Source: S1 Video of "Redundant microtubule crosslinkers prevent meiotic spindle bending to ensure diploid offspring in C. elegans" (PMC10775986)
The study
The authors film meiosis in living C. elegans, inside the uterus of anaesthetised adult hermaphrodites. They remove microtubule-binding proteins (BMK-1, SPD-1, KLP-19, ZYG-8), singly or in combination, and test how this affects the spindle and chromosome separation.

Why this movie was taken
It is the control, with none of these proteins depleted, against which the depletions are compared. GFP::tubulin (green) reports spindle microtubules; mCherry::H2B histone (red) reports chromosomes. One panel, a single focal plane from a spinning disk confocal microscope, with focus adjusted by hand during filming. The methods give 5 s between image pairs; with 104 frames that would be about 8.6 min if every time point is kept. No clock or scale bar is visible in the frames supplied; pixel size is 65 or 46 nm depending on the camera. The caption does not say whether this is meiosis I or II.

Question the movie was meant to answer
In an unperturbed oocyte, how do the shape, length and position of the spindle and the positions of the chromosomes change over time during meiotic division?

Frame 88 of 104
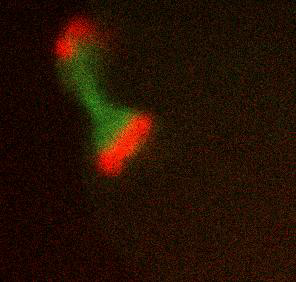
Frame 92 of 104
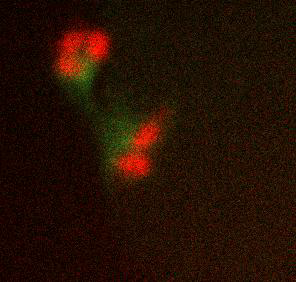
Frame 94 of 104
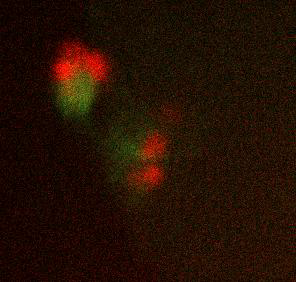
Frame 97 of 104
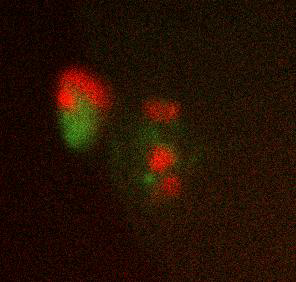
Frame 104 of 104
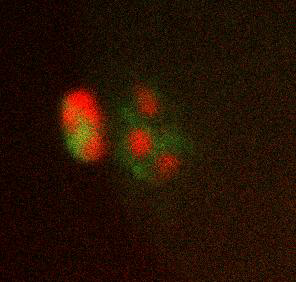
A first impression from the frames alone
Most of the remaining midzone tubulin ends up with the outer, probably polar-body, chromosomes. Seen: in 88-89 the narrowest part of the stalk lies somewhat nearer the inner funnel. In 92 the link fades there. From 94 a blunt bundle, wider than the earlier stalk, sits against the outer chromosomes, while the inner side has only sparse tubulin. Inference: the midzone may break or be pinched on the inner side, and the remnant may retract or be compacted outward. Alternatively, microtubules may disassemble faster in the oocyte cytoplasm and be protected in the polar body. Discarding old spindle this way could clear the oocyte for the next spindle. The focal shift at 92-94 could exaggerate the bundle's sudden appearance, but the imbalance lasts to the end.

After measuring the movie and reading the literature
Polar body keeps a compact tubulin plug
In one normal worm egg filmed at one depth, the outer chromosomes, probably in the first polar body, keep a dense plug of tubulin after the spindle parts while the egg side shows a looser network, but the movie does not show that most of the old spindle went to the outer side.

In one control oocyte of one, the two chromosome sets part with their tubulin in visibly different states. In frames 84-89 a stalk joins them; by 91-93 it fades near the middle. From 93-94 the outer set carries a blunt, dense plug, while the inner funnel becomes a faint cloud and then, from about 96-97, a meshwork around separate chromosomes. This fits meiosis I ending and the next spindle forming, but the stage is inferred.

The decisive tests cannot be run: there are no z-stacks, no membrane marker, no photoconversion and no second control movie. Within those limits the outer side is denser at the end. Peak green, outer against inner, is 128/79 at frame 98 and 138/97 at 102, with both sets sharp. This is not wholly new: the ratio was already 1.30 at 84-86 and reversed at 88-89.

The first reader's title is not established. Outer share of summed green is 0.40-0.48 at 91-93 and 0.44-0.49 at 100-104 in two scripts. In between it reaches 0.63-0.77 with the inner set defocused, yet it is still 0.61 at 98 in focus by one script (0.53 by the other), which favours the reader. Background outside the embryo is lower than assumed, so outer shares are understated and may be about half. The break position is mixed: least green lies inward at 84-87 but central to outward at 88-96.

The best account is a roughly equal split with unequal fates: microtubules enclosed in the polar body stay packed while the oocyte dismantles its half. Enclosure, protection and reuse are untested, and focus contributes to the plug's apparent growth.

Other movies give limited support. One of five, S5, has a clear plug in usable frames, in a depleted spindle with unstable focus, and its outer share falls to 0.48-0.50 at the end. S6 has a green-filled body of uncertain origin. S2 and S3 lack a plug, with abnormal extrusion; S9 ends too early.

The source paper's Fig 1E appears to be this oocyte, ending near frame 91; its Fig 2G 'normal' shows green inside a polar body beside a new spindle, without comment in passages read. The end state is pictured but not analysed. In mouse, the nearest paper opened, the midzone is unequal the other way. Worm papers with these markers did not report the sharing in passages read. This is probably an ordinary spindle remnant in a polar body, and of modest interest.

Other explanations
1. Mainly focus and orientation: the outer set rotates into the plane and the inner leaves it. For: red sharpness and green change together at 93-96; the share swings 0.36 to 0.77 in eight frames. Against: higher outer density at 98 and 102 with both sharp. About 0.2 as the whole explanation; certainly contributes.
2. Unequal severing or outward retraction (first reader). For: least green on the inner side at 84-87, narrowest width at 0.53-0.58 at 88-90, outer share 0.61 at 98, S5 midzone brighter outward before separation. Against: least green at 0.35-0.48 in 88-96 and outer share 0.40-0.48 at 91-93. About 0.15.
3. New polymerisation or tubulin concentrating in the polar body. For: outer green rises 63k to 151k (92-100). Against: refocusing predicts the same; never above frame 86. About 0.1.
4. mCherry bleed-through: rejected; equally red inner chromosomes are dark in green.

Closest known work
Nearest opened: PMC10654508 (mouse meiotic midbody cap): telophase I midzone microtubules are unequal, ball on the egg side and socket on the polar-body side, with more on the EGG side. Same: unequal midzone in polar-body division. Differs: species, earlier stage, opposite bias.
PMC7571700 (opened passages; C. elegans): same markers, integrated spindle tubulin, anillin-dependent midbody tube; cites large polar bodies when meiosis II spindle disassembly is incomplete. No sharing between sides in the passages read.
PMC10569601 (opened passages): GFP::TBB-2 during extrusion, on sub-cortical microtubules.
PMC7760350 (abstract only, a check, ascidian): PB1 midbody remnant guides PB2; not spindle tubulin.
PMC5576904 not available. Fabritius et al. and Dorn et al. are leads from memory; a search did not return them.
Left as new: only the frame-by-frame description of the plug and the opposing egg-side meshwork in one control oocyte.

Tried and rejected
Summed green as proof of majority inheritance: rejected, because it depends on focus, segmentation and background, and the late inner sum includes meshwork. My earlier statement that the outer majority appears only when the inner set is defocused was wrong (0.61 at frame 98, in focus) and is withdrawn. Inner-side cut: not supported overall, though 84-90 partly favour it. Clipping and bleed-through: rejected. Frames 66-73 of a check have unstable regions and were not used; a check crashed on a print error.

